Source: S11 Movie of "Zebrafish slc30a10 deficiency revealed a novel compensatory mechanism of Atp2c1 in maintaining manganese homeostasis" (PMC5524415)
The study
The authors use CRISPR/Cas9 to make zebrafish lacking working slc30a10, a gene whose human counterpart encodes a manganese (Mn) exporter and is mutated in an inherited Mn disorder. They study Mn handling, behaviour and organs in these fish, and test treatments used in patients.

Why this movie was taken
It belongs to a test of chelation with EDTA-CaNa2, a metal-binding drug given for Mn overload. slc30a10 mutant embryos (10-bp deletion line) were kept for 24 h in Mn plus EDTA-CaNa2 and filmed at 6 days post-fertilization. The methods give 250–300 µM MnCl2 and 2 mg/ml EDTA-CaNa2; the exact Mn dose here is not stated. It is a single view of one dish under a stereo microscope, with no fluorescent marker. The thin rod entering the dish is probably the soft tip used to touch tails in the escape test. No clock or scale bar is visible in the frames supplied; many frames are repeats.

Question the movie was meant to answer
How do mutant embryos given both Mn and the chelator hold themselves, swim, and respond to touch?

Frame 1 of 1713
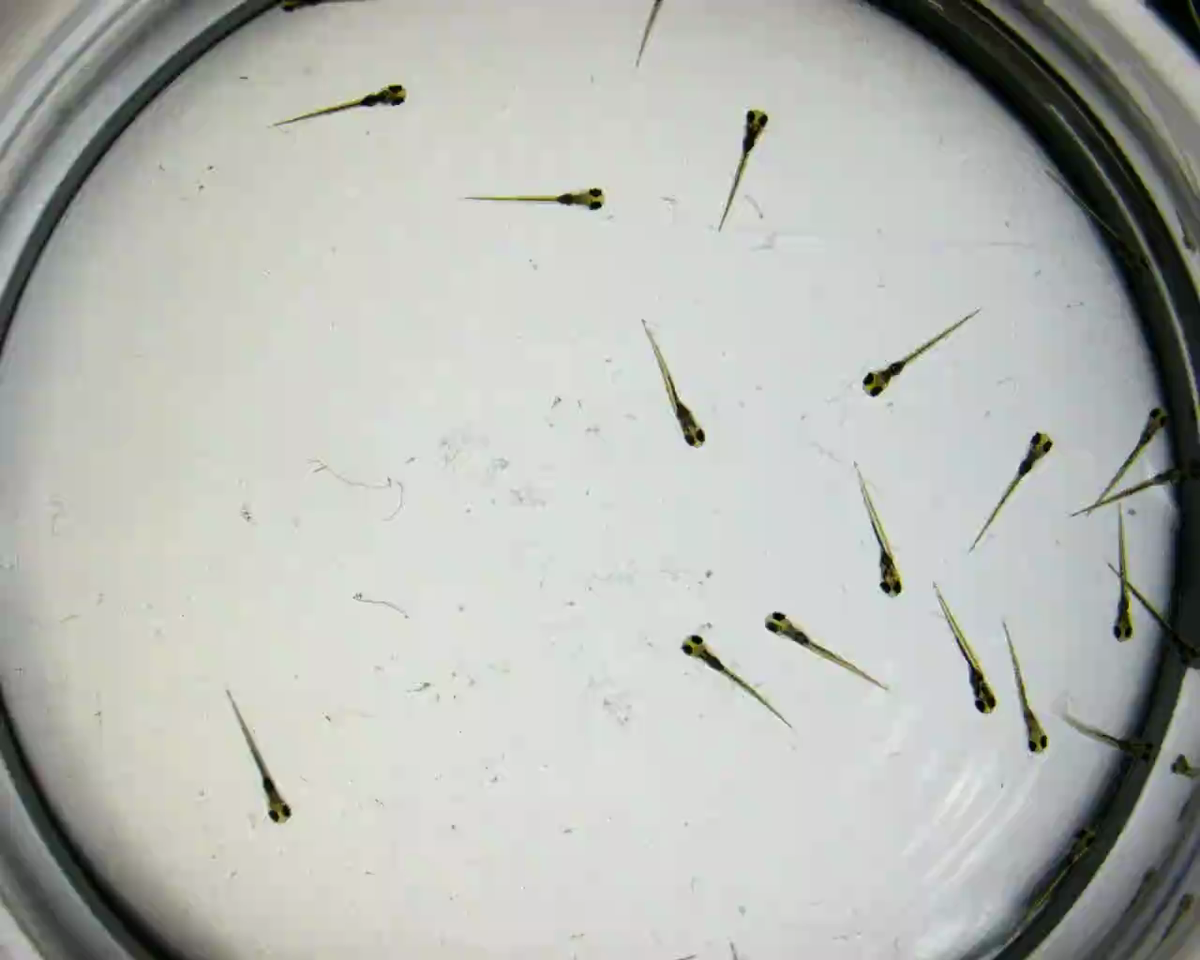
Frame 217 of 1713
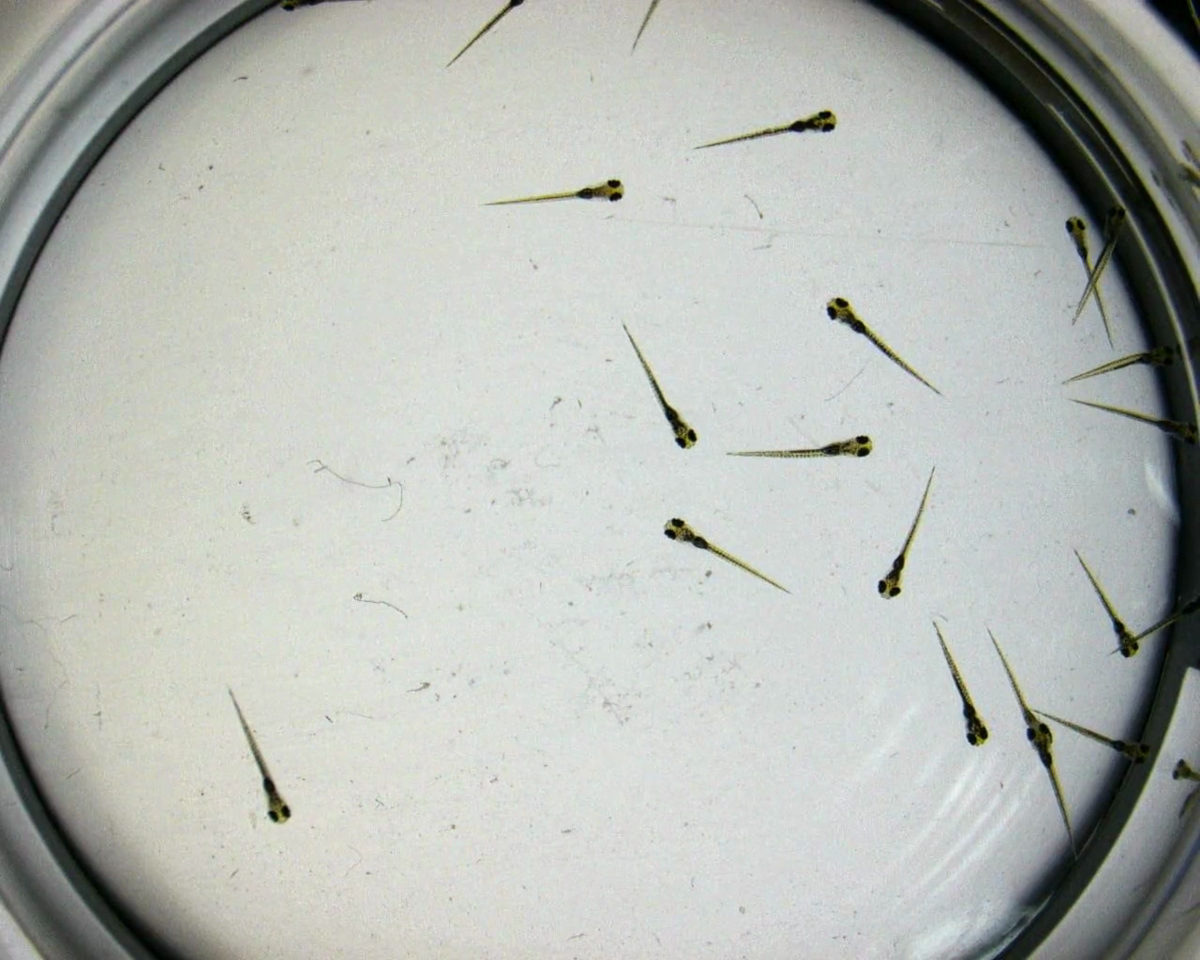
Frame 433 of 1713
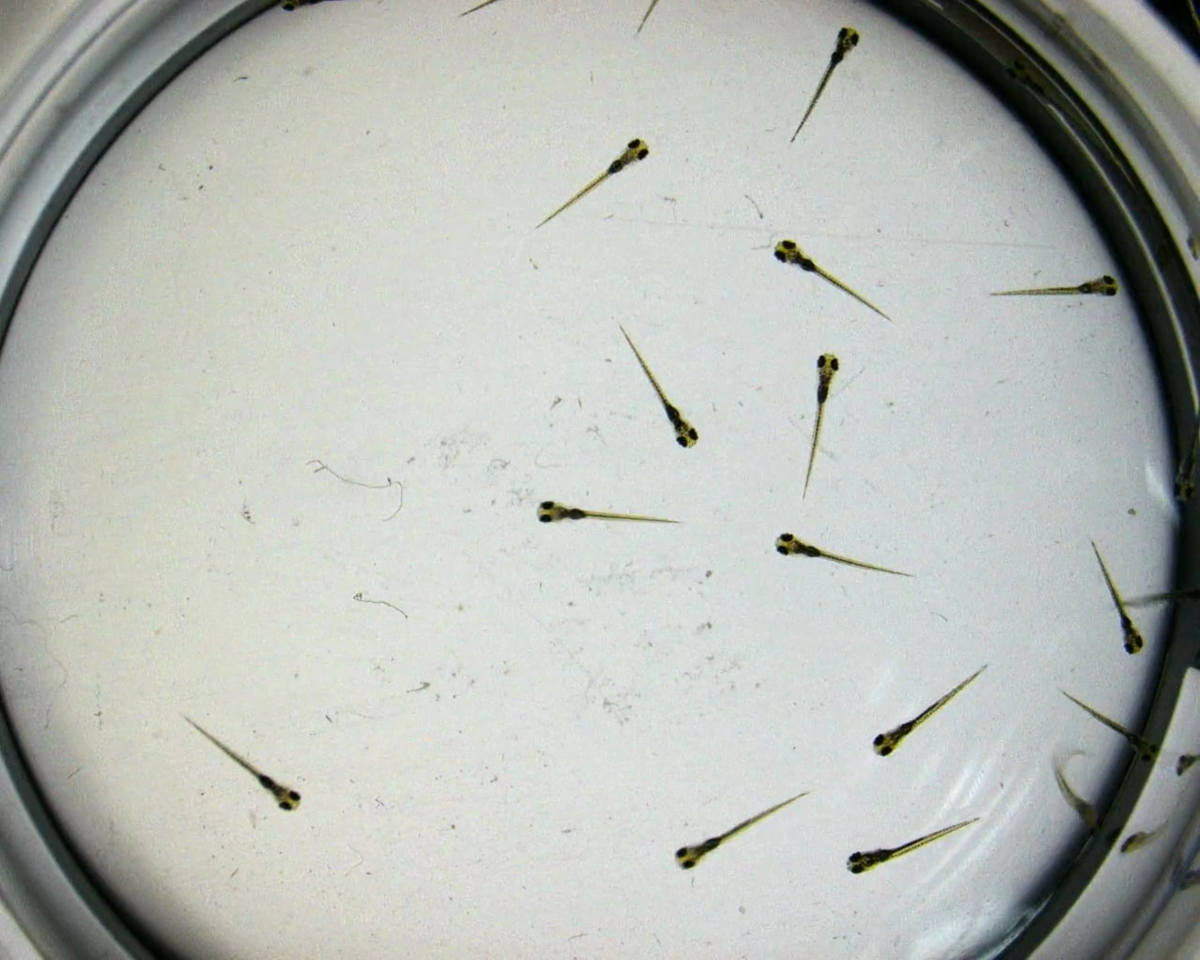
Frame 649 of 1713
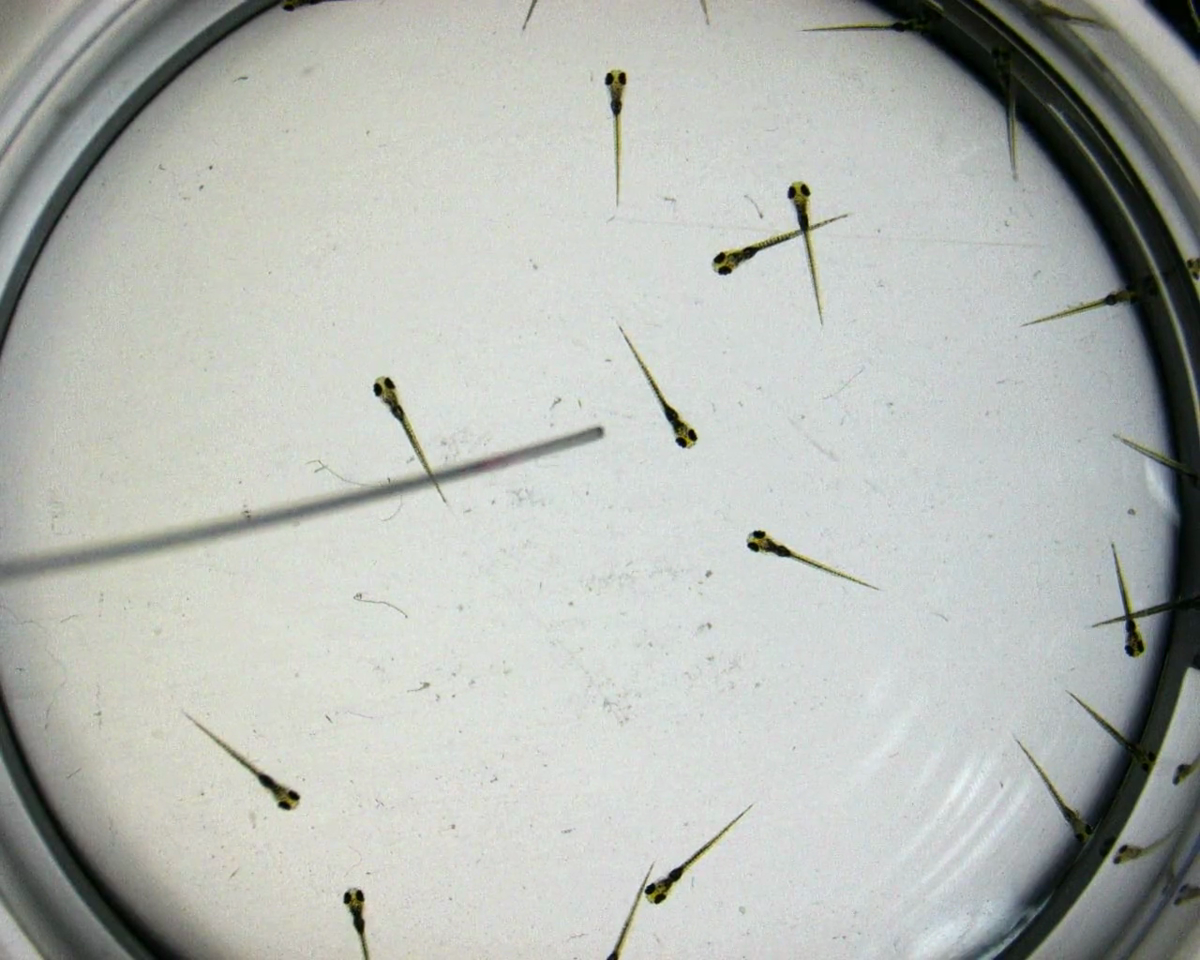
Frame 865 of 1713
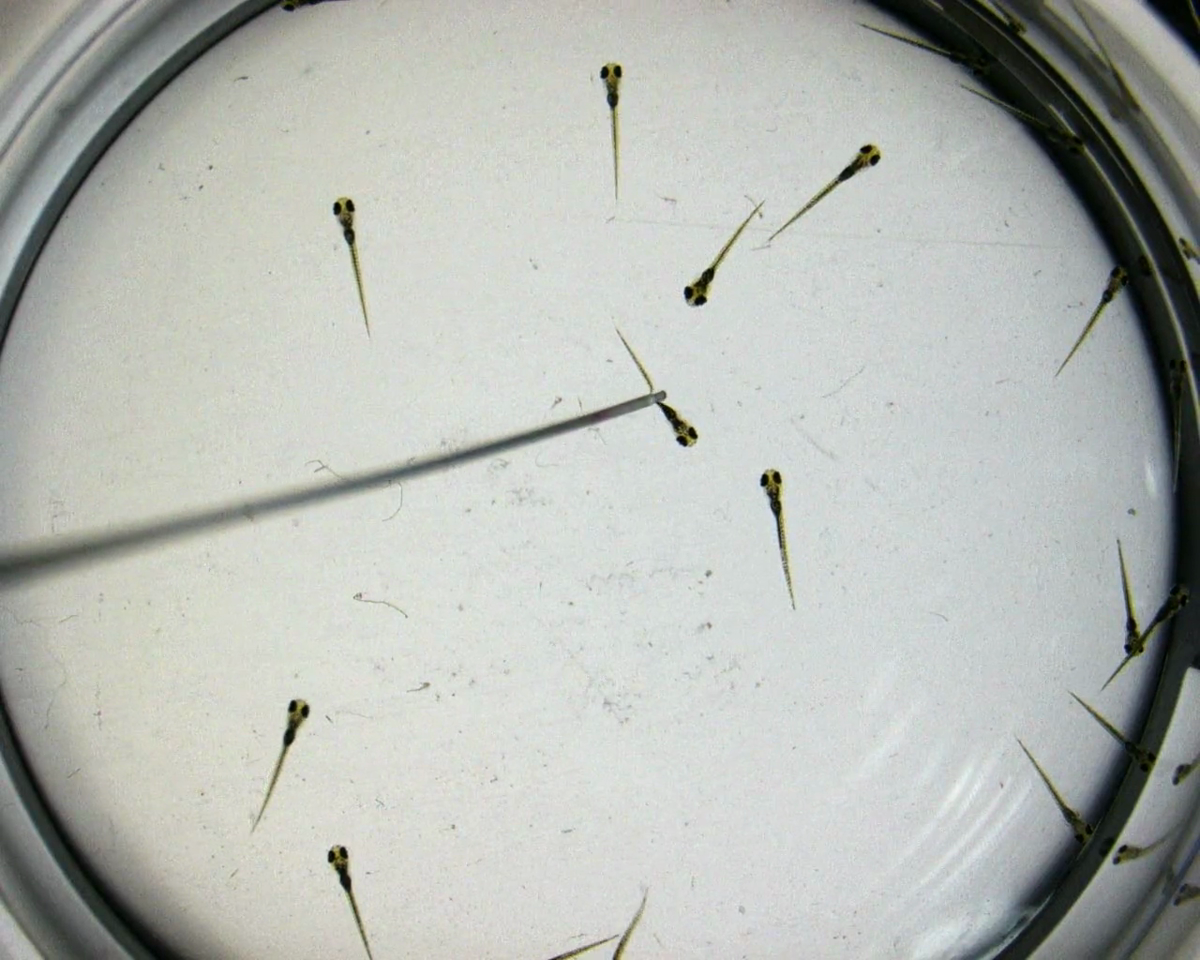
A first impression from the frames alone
The stillest larvae tolerate the tip for a long time, then give full escapes: possibly a sleep-like raised arousal threshold. Seen: this larva holds essentially the same place and heading in every view from frame 1 to 881, while most open-water neighbours change heading or place. The tip lies over its trunk in projection by about 832-881 before the strong bend near 916-930. A second larva rests almost unmoved from about 490 to 1223, then makes the C-bend at 1258. Established: quiescent zebrafish larvae can enter sleep-like states with a raised threshold to stimuli. Inference: long rest, rather than weak touch neurons or Mn damage, could explain the delayed response. The operator may also choose still larvae, so the touch test would sample the least aroused fish. Poor contact by a rod at another depth is a strong alternative.

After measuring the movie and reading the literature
Late fish escape probably reflects late probe contact
One still zebrafish larva seems to ignore a probe before fleeing, but the probe tip looks to be at the water surface above it for most of that time, and the other touches seen do not show that stiller fish tolerate the probe longer.

What could not be tested comes first: no side view, no force record and no clock in S11, so true contact and true latency are unknown. The water-line measurement exists for 1 of 4 S11 touches viewed closely.

The first larva's stillness is real. It makes no step above 6 px from frame 1 to 913, apart from a slow early drift, while other tracked open-water larvae rested for at most 378 file frames. The rod overlaps its trunk from about 826 and the strong bend is seen at 916.

Overlap is probably not contact here. A notch near the tip changes position along the rod, so it is not a mark on it; I infer a water line. It stays 10-19 px from the tip until 877 and reaches 40 px by 901. The body is first hidden and bent beside the rod, then straight with the tip at its flank. The bend follows 20-50 file frames after immersion, depending on when immersion is counted. Against this reading, the notch is already 10 px back at 805, so slight immersion throughout is possible.

The other three S11 touches do not support a rest-raised threshold. The second still larva bends at 1258 with a visible gap to the tip. Another is pushed at 1072-1081 and gone at 1084. The longest overlap, 1501-1576 with a break, is in a larva that had just moved at 1402-1420. Four touches are too few for a rule.

In S3, S4 and S7 the first target (3 of 3) is also still, has the tip over or beside it, and later escapes. Two are wild type, so mutation and chelator are not needed for the pattern. S3 shows the rod descending into focus. S4 counts against a pure lowering account: a long-still larva stays about 2 s with the tip across its tail, depth unknown.

Sleep is unlikely. Larval sleep is defined by at least one minute of inactivity (PMC3620505). At S4's 89 file frames per second the rest would be about 10 s, and at 24 fps under 40 s; S11's own rate is unverified.

The paper reports restored locomotion and escape, and Fig 4D plots percent normal locomotion, not latency. The supplementary figures were not opened.

I commit to late lowering of the rod for the first larva at about 70%, with ordinary threshold variation or weak contact as the main alternative. The practical point: top-view overlap should not be scored as contact.

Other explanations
1. Sleep-like raised threshold: about 5%. For: first larva very still; S4 long-still larva stays about 2 s. Against: larval sleep is defined by at least 1 min inactivity (PMC3620505), and the rest seen is under 40 s at any rate of 24 fps or more (rate unverified); of the 3 other S11 touches viewed, none shows a long-rested larva tolerating contact: one bends with a gap (1258), one leaves promptly after being pushed (1084), and the longest overlap is in a recently active larva (1501-1576).
2. Ordinary variation in touch threshold or weak contact: about 20%, alone or added. For: the 1501-1576 larva and the S4 larva. Against: depth unknown in both.
3. Residual Mn or mutant touch deficit: about 3%. Against: outward pattern also in wild type S3 and S7 (2 larvae).
4. Operator picks still fish: plausible, compatible with the main reading. First targets in S3, S4, S7 are still from frame 1 (3 of 3), but many untouched larvae are still too, so selection is not shown.
No test here could separate rest time from contact force; calibrated taps with a side camera are needed.

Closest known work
Nearest opened: PMC3620505 (passages read), review: larvae respond less to mechanical stimuli after at least 1 min of inactivity. Same idea; differs in longer rest and controlled assays. Left as new: nothing shown; only an untested thought about shorter rests. PMC6449028 (passages read): touch-evoked C-start and habituation in restrained larvae; same reflex, different question. Abstracts only: PMC4351627 (larvae sense minute water motions), PMC4606453 (arousal threshold in dbh mutants), PMC4213728 (Mn-treated larvae, posture and locomotion).

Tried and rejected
Fixed mark on the rod as the notch: rejected, since its distance from the tip changes about fourfold. Rest time as predictor of delay: 4 S11 touches viewed, too few for statistics, and the cases conflict. Column centroids of the tail as a measure of image bending were contaminated by the rod near the crossing, so they do not count; that point rests on images only. Duplicate detection gave no camera rate in S3 or S7; only S4 has a readable clock among movies viewed.

